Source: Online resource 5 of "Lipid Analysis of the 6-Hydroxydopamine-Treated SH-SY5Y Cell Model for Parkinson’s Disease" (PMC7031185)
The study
The authors treat the human neuroblastoma line SH-SY5Y with the neurotoxin 6-hydroxydopamine (6-OHDA), a cell model for Parkinson's disease, profile its lipids, and test how changing cholesterol affects the cells.

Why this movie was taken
It follows a fixed-endpoint survival assay of cholesterol doses, looking at the highest dose in living cells over time. Four panels, labelled in the frames: control (top left), 40 µM cholesterol (top right), 6-OHDA (25 µM; bottom left), 40 µM cholesterol + 6-OHDA (bottom right). Grey is transmitted light; green is CellEvent Caspase-3/7 reagent, which reports caspase-3/7 activity (apoptosis), added at the moment of treatment. Cells had been plated 24 h earlier. Imaging lasted about 24 h in 98 frames, so about 15 min per frame. The printed clock starts at 00:00:00 and reads 00:15:00 in the last frame, apparently having restarted after 24 h. No scale is given. Background brightness differs between panels.

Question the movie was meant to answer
Does 40 µM cholesterol, alone or with 6-OHDA, change whether and when cells die, and does cell number or shape differ between conditions?

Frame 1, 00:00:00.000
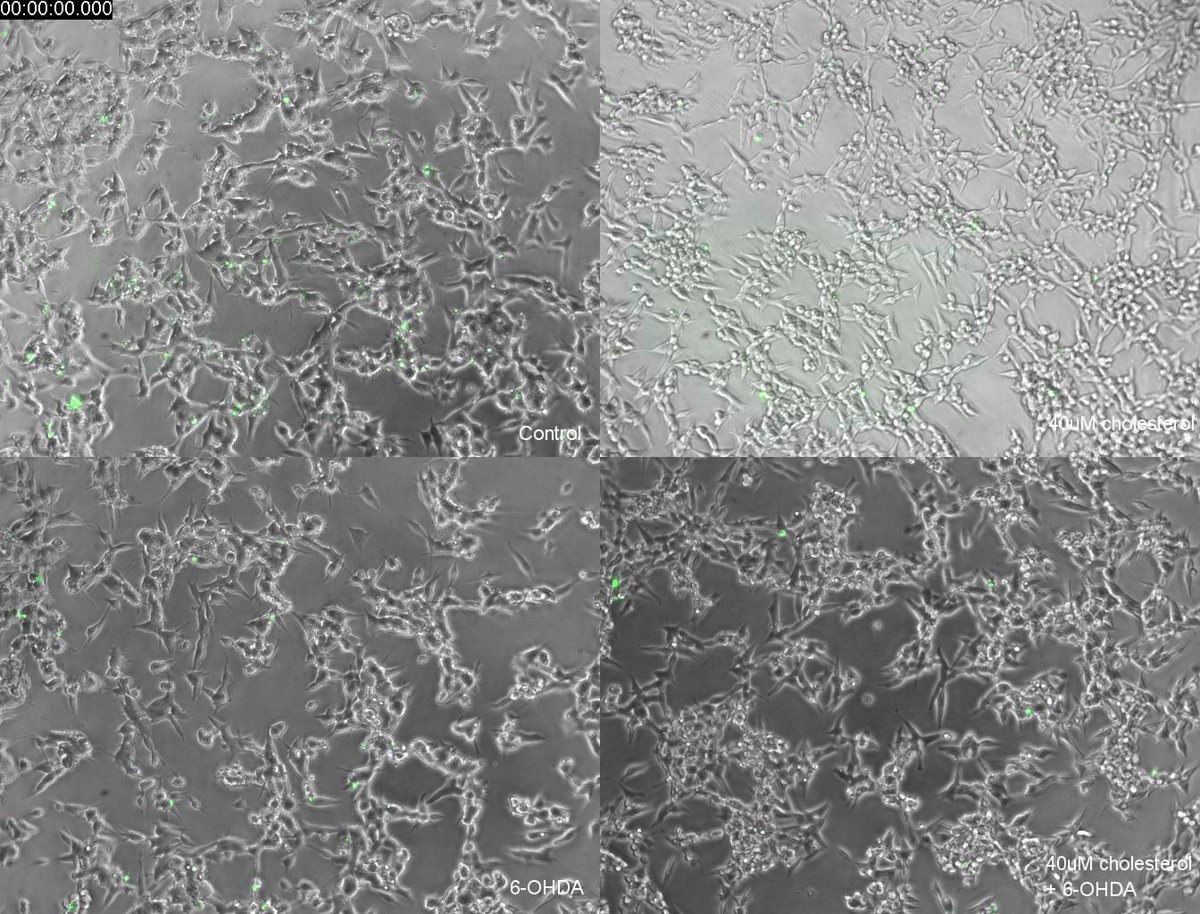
SH-SY5Y cells are dividing, catecholaminergic neuroblastoma cells that grip the dish, extend short neurites and tend to pile into clusters. All four populations show this healthy adherent form now: spindle-shaped and angular cells with tapering processes, linked into chains and mounds with bare substrate between them.

From other work, 6-OHDA enters such cells through catecholamine transporters and also oxidizes in the medium. The resulting peroxide and quinones damage mitochondria, which can release cytochrome c and activate caspase-3/7. These caspases cut the CellEvent peptide, freeing a dye that binds DNA, so a bright nucleus reports a cell executing apoptosis. Added cholesterol could stiffen membranes and buffer this injury, or load mitochondria and worsen it; the experiment asks which, if either.

At treatment, only scattered cells in each condition have active caspase-3/7. Control has at least as many as the others, so these probably reflect background death from plating and culture rather than the toxin. The faint haze in the cholesterol-only panel is diffuse, not nuclear, so it does not indicate apoptosis. Starting density already differs: the 6-OHDA-only cells are sparsest, covering roughly 64% of their field against 76–79% in the other three, and both cholesterol-treated populations start with crowded mounds. The two toxin-treated populations are therefore not density-matched, and each must be judged against its own start.

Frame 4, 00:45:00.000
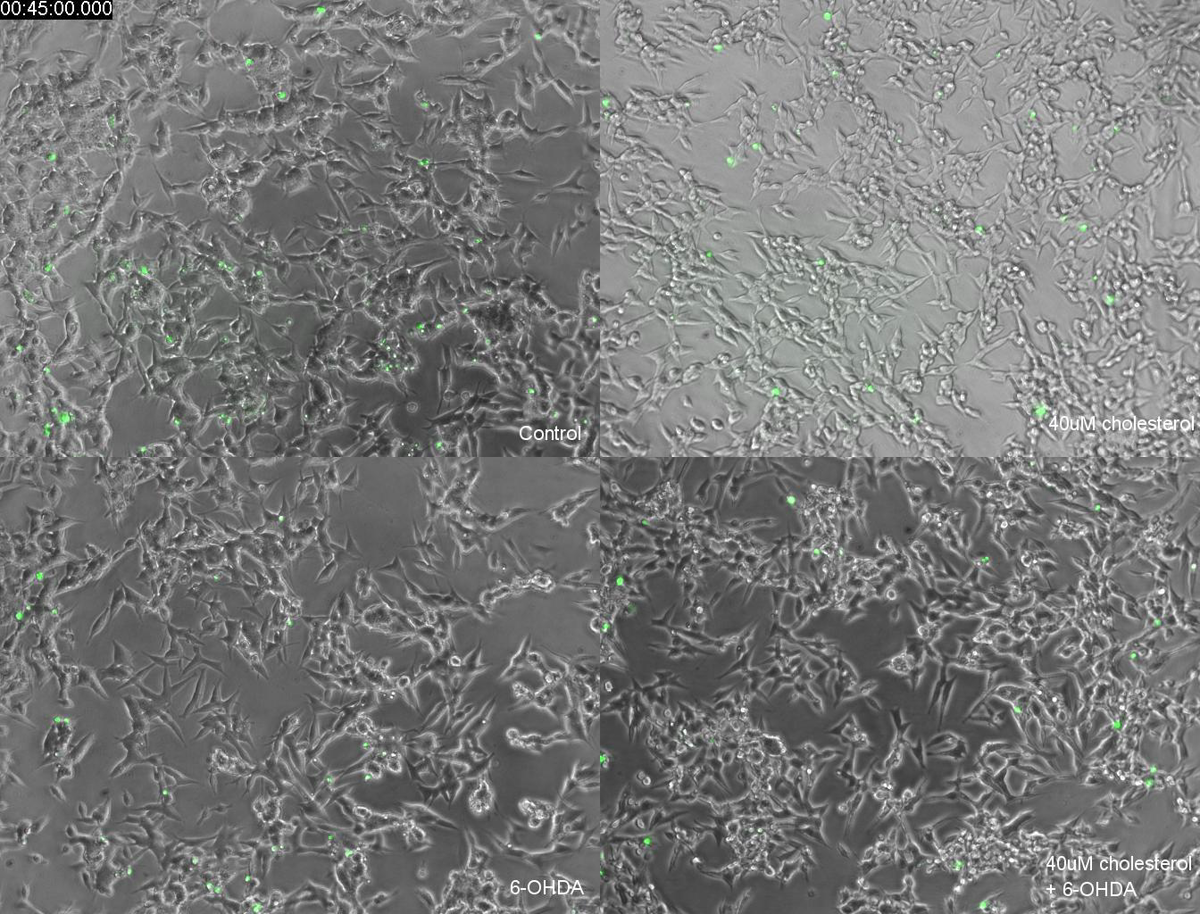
The cells in all four conditions are spreading. Rounded, bright-edged cells in chains and mounds have flattened into angular, spiky ones, and the strands have loosened into the gaps, most clearly in control and 6-OHDA. Change within 45 minutes fits cytoskeletal remodelling rather than growth: actin probably pushes out protrusions that form new adhesions as cells recover from cooling and medium exchange during dosing. Some loss of edge brightness could be focus drift, but outlines changed too. The starting shape was therefore probably partly retracted, not fully settled as I suggested.

Since 6-OHDA-treated cells spread like control, the toxin has not yet visibly disabled their motility or adhesion.

A few more caspase-3/7-positive cells become detectable in every condition, including 6-OHDA alone; the rise is proportionally largest in the two cholesterol populations, while control keeps its speckled clusters, probably fragmented dying cells. A rise shared by untreated and treated cells fits the reporter itself: it was added at treatment and needs time to enter cells and be cleaved, so it probably reveals cells already dying and is not yet evidence of cholesterol toxicity.

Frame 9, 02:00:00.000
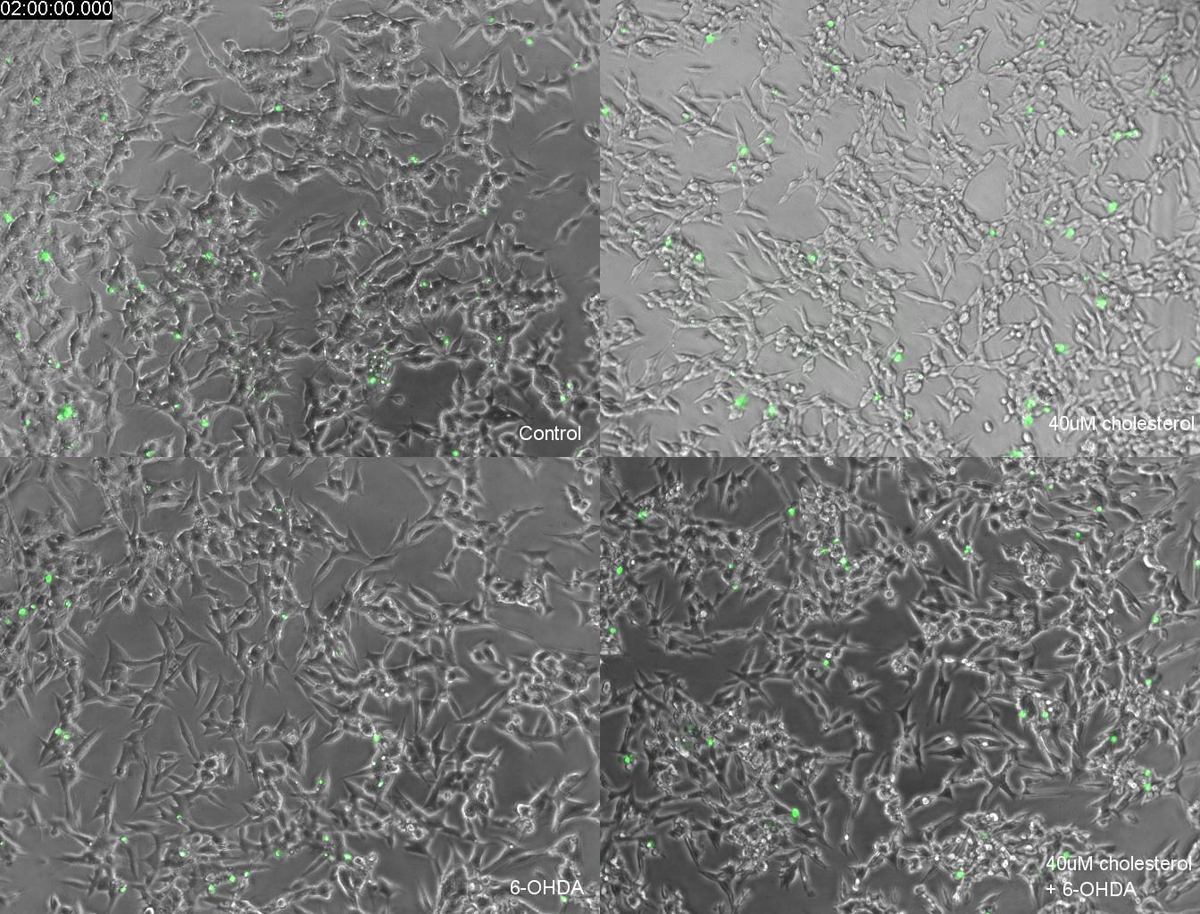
Cells in all four conditions keep spreading and crawling, so two hours of 6-OHDA has not collapsed their cytoskeleton or adhesion. The 6-OHDA population shows this best: compact, bright-edged clumps loosen stepwise into flat, pointed cells that bridge the gaps. Cell movement, not division, probably explains most of this filling.

Caspase-3/7-positive cells have become somewhat more numerous in both cholesterol conditions, and with cholesterol alone several spots are also larger or brighter. Control and 6-OHDA alone show no clear rise. Because the same reporter is in every well, loading delay alone explains this difference less well than before. Cholesterol may be tipping a vulnerable minority into apoptosis, but denser starting fields and cells drifting in could also contribute, and most cholesterol-treated cells still look attached and elongated.

Little toxin-driven caspase activity is expected yet. In differentiated SH-SY5Y cells, cleaved caspase-3 was not detected 2 h after 6-OHDA but appeared by 24 h at higher doses (PMC3435291), so 6-OHDA cells could already be damaged upstream without showing it here.

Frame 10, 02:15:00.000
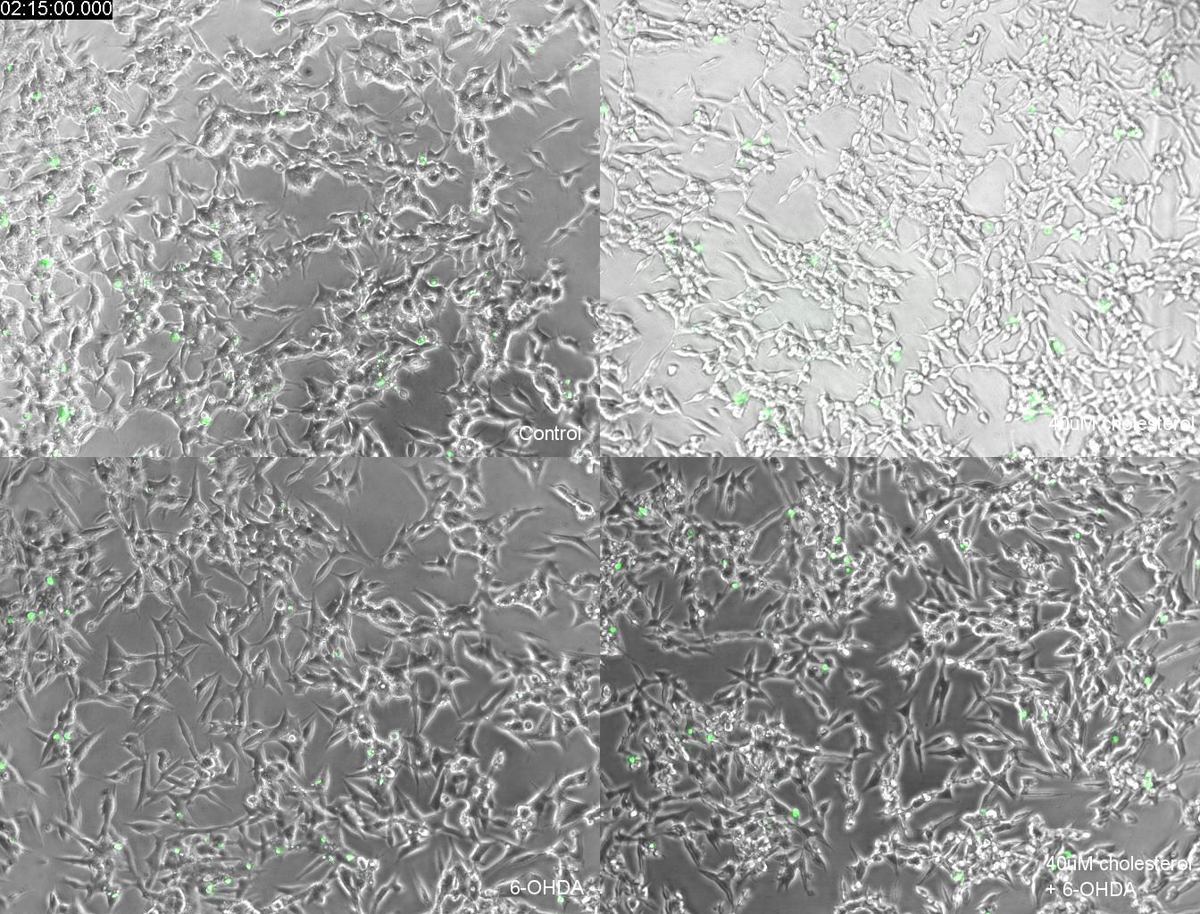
The cells have not visibly changed their state in these 15 minutes. Their edges suddenly look thicker and brighter in all four conditions, most strikingly with cholesterol alone, where many look rounder. But chains, gaps and individual processes stay largely in place, and four separately treated populations are unlikely to round up together, so this is most likely a focus and illumination shift rather than retraction. Part of the earlier "flattening" that I read from fading edges could therefore also have been focus; the cells' movement into gaps is firmer evidence of spreading.

Most caspase-3/7-positive cells are the same ones as before, as expected once cleaved dye is bound to DNA. Their paler look against the brighter background does not mean caspase activity has fallen. Perhaps one or two new positive cells appear with cholesterol alone, too few to strengthen the case for toxicity. 6-OHDA cells remain pointed and attached, with no wave of apoptosis.

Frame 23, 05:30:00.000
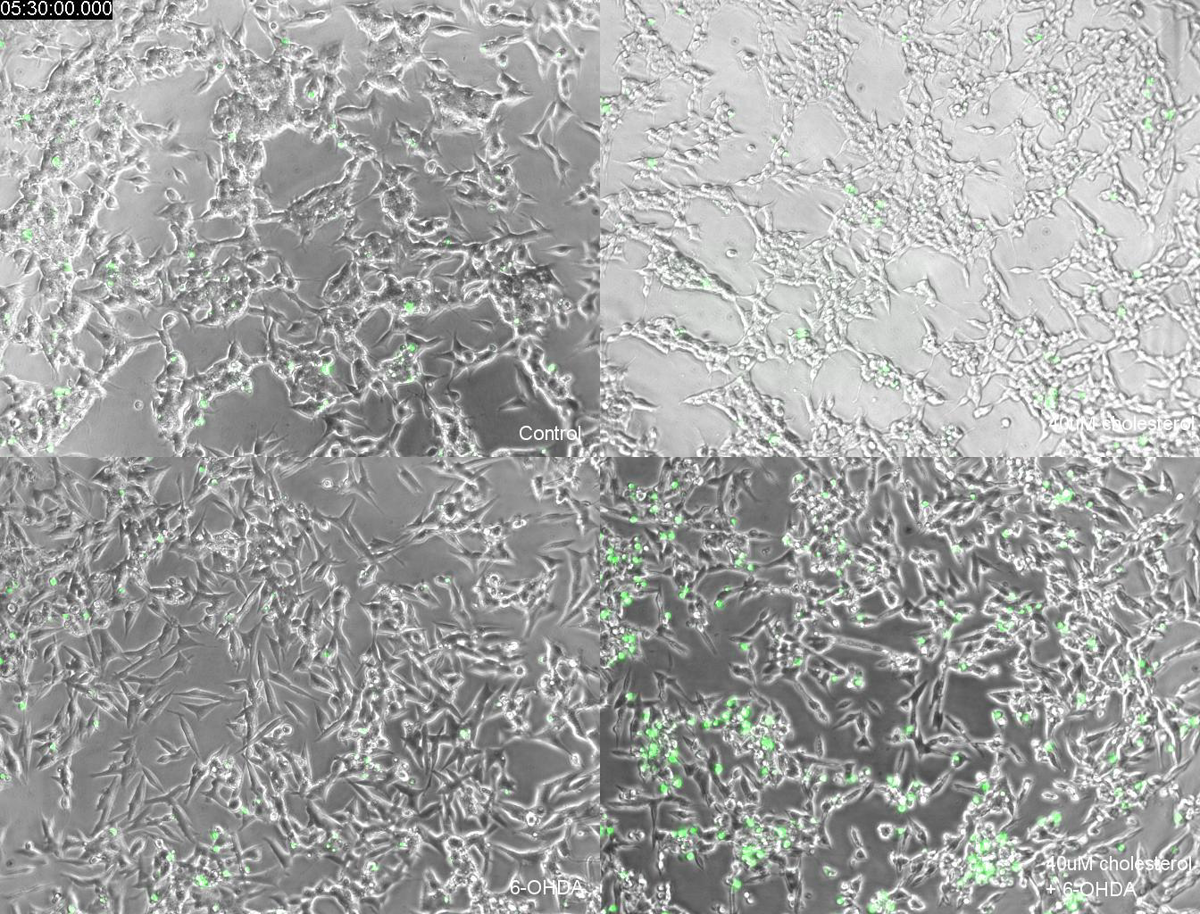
Cholesterol plus 6-OHDA has pushed many cells into apoptosis, while either agent alone has not. In the combined condition, caspase-3/7-positive nuclei begin to increase by about 4 h, multiply clearly by 4.5 h and keep spreading to 5.5 h. They gather in crowded patches where cells have rounded up, although many elongated cells between them remain attached and negative.

A delay of hours followed by a steep rise fits injury building upstream until mitochondria release cytochrome c. Cholesterol may have lowered that threshold: SH-SY5Y cells loaded with cholesterol lose mitochondrial glutathione and become more sensitive to the oxidative injury caused by amyloid-β (PMC9996936). The patchiness could reflect shared local stress or simply cell density, and this population also began denser than the toxin-only one.

Cholesterol-only cells show no comparable rise, weakening my earlier suggestion that cholesterol itself was tipping cells into apoptosis. 6-OHDA-only cells stay spindle-shaped and spread wide, but a slow rise in positives is just becoming detectable from about 5 h. Control cells instead draw together into compact islands, widening the bare gaps, probably through cell–cell adhesion and contraction rather than death; cholesterol-only cells form similar networks.

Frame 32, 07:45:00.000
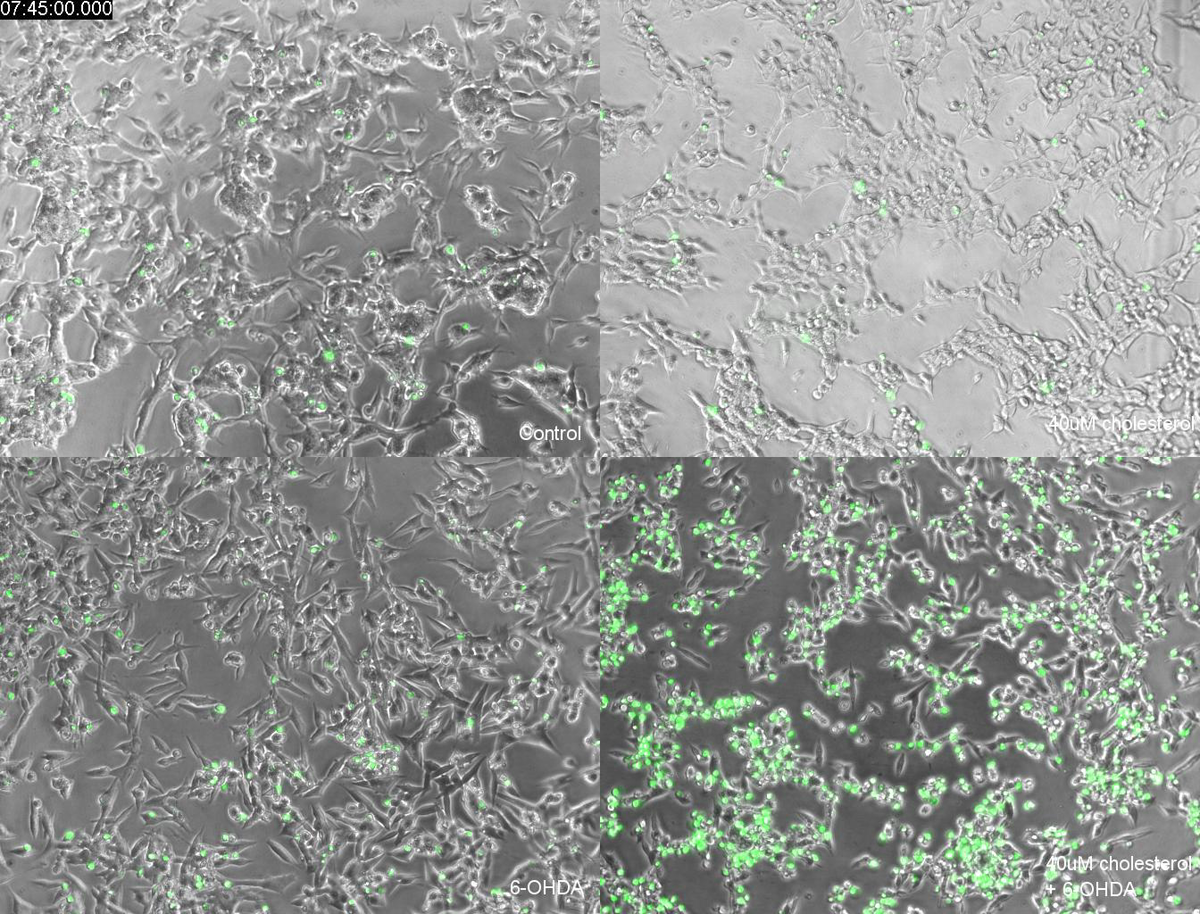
Apoptosis in the cholesterol plus 6-OHDA cells has spread from the first crowded patches to much of the population. Caspase-3/7-positive nuclei increase throughout the interval, and cells that were elongated and negative at 5.5 h withdraw their processes, round up and break their chains into beads, widening the bare gaps. Many rounded cells are still negative, so loss of adhesion seems to come before detectable caspase signal, perhaps because oxidation and falling ATP disturb actin first, though reporter lag or caspase-independent death could also explain them. The staggered recruitment fits cells crossing a mitochondrial threshold at different times.

6-OHDA-only cells have begun their own wave. Their positives more than double across these two hours, rising smoothly from about 50 to more than 100, mainly in denser clusters, and some cells there round up while those between them stay spindle-shaped. The toxin alone is thus starting the same process about two hours later, and so far in fewer cells.

Cholesterol-only cells keep their networks with no sustained rise, which favours synergy over simple cholesterol toxicity. Control islands tighten further, but flat cells now occupy several gaps between them, so the earlier widening was not lasting.

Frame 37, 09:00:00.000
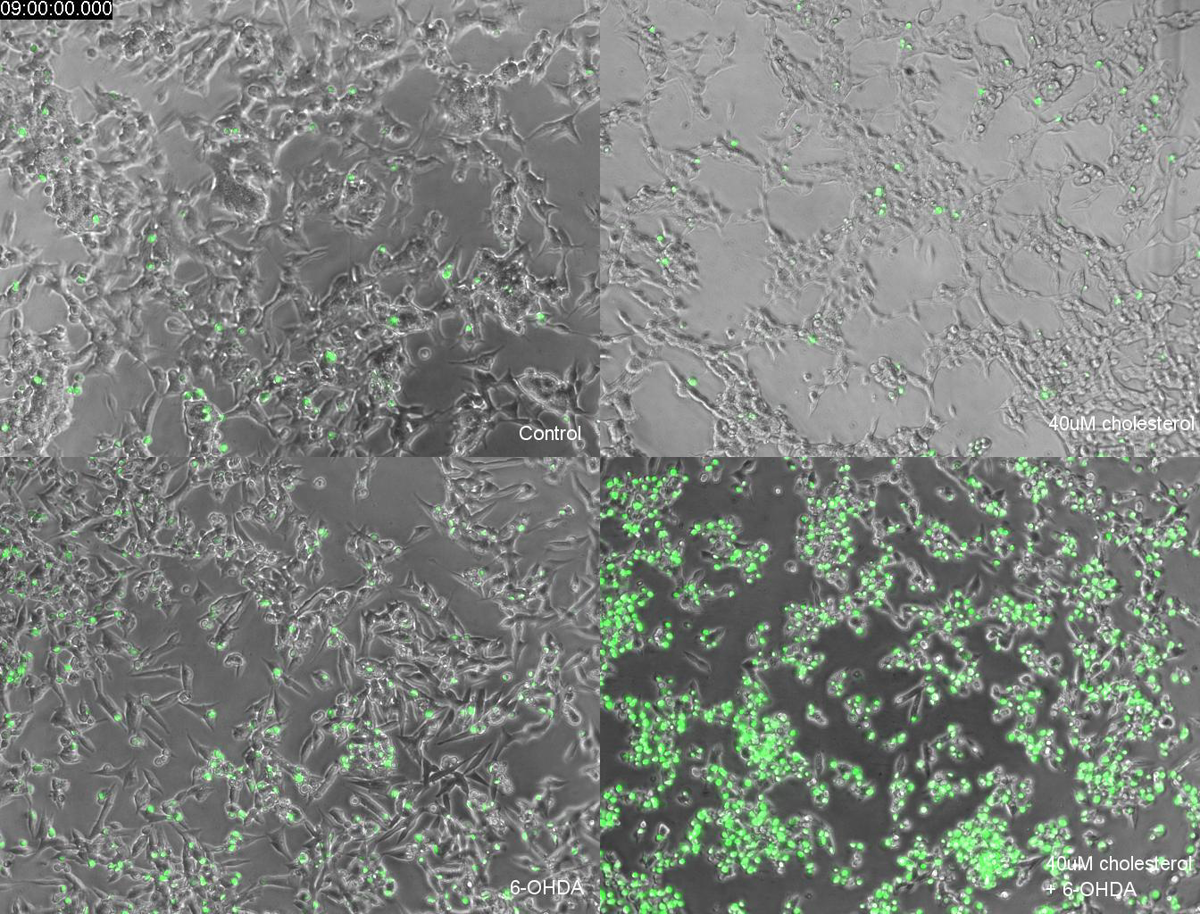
Apoptosis in the cholesterol plus 6-OHDA cells is now converting the cells that had already rounded up. Caspase-3/7-positive nuclei fill in within existing clumps and appear in the small groups between them, more as a steady increase than a new wave. Many clumps that held round but negative cells at 7.75 h now carry signal, which supports rounding preceding detectable caspase activity and makes purely caspase-independent death less likely for those cells. Remaining chains contract into compact knots, but a few pointed, negative cells persist in the gaps, perhaps because they took up less toxin or have stronger antioxidant defences. Most dying cells stay in their clumps rather than floating away, so the loss of spread area reflects shrinkage more than detachment.

6-OHDA-only cells are now recruiting fast: their positives nearly double in these 75 minutes, to more than 200, filling dense clusters that round up and appearing in scattered cells as well. Many spindle-shaped cells still stretch between the clusters, so this population now resembles the combined one two hours or so earlier. Cholesterol-only cells keep their networks without a clear rise. Control islands persist with scattered positives; their softer edges are probably focus.

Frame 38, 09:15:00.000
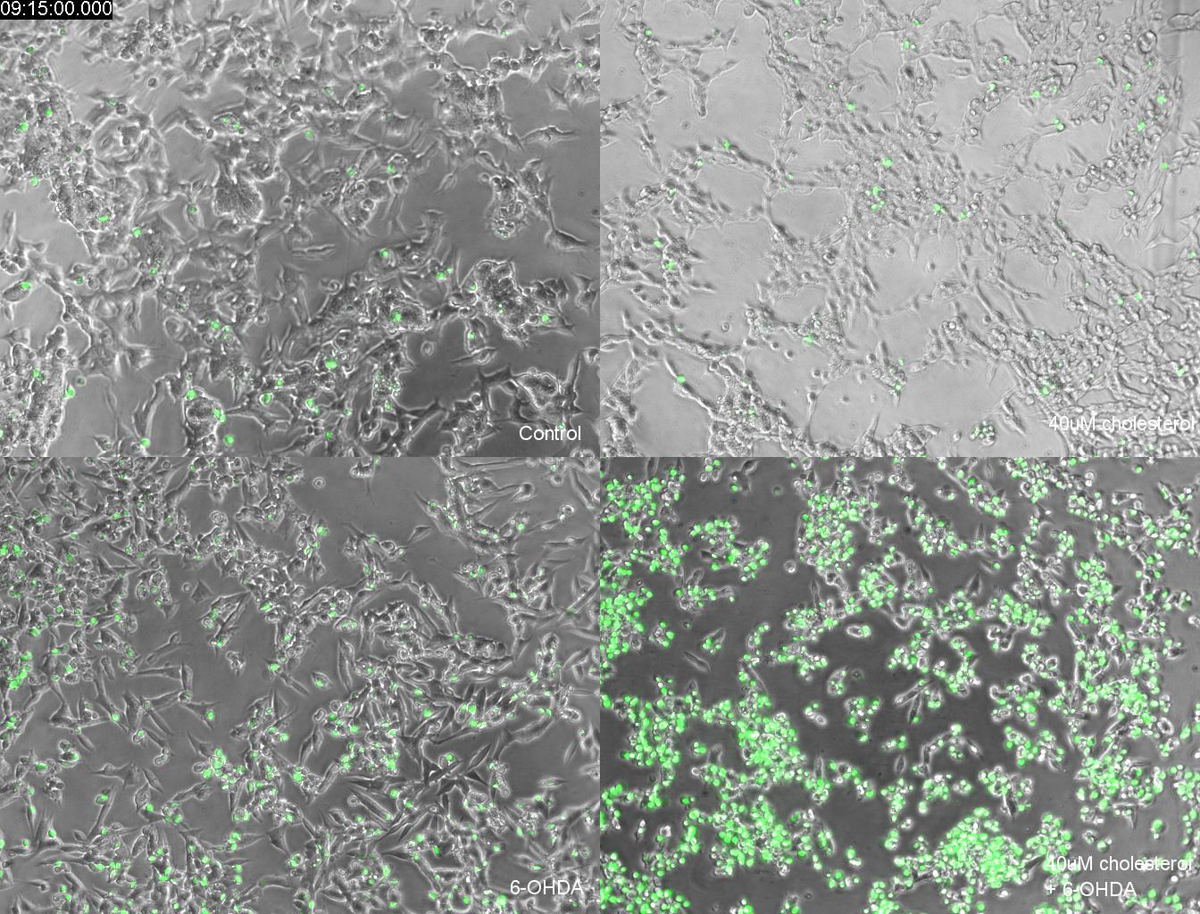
The cholesterol plus 6-OHDA cells continue the same apoptotic conversion, with no new phase in these 15 minutes. Most caspase-3/7-positive nuclei were already positive, and perhaps a few more appear among round cells at clump edges. With so many cells already committed, further increases come from the shrinking negative remainder. Clumps stay in place, so cells that have executed apoptosis are still held by neighbours or residual adhesions.

Cholesterol-only cells keep their network without new apoptosis. One strand crossing a gap seems to have let go of its far side, while its neighbours hold. This probably reflects ordinary tension and motility within the network, since positives there do not increase.

6-OHDA-only cells remain mid-wave, with positive, rounding clusters beside cells that are still spindle-shaped. Control islands are little changed. Crisper edges and paler signal in several panels at once point to a focus or illumination shift like that at 2.25 h, not to cells rounding up or caspase activity falling.

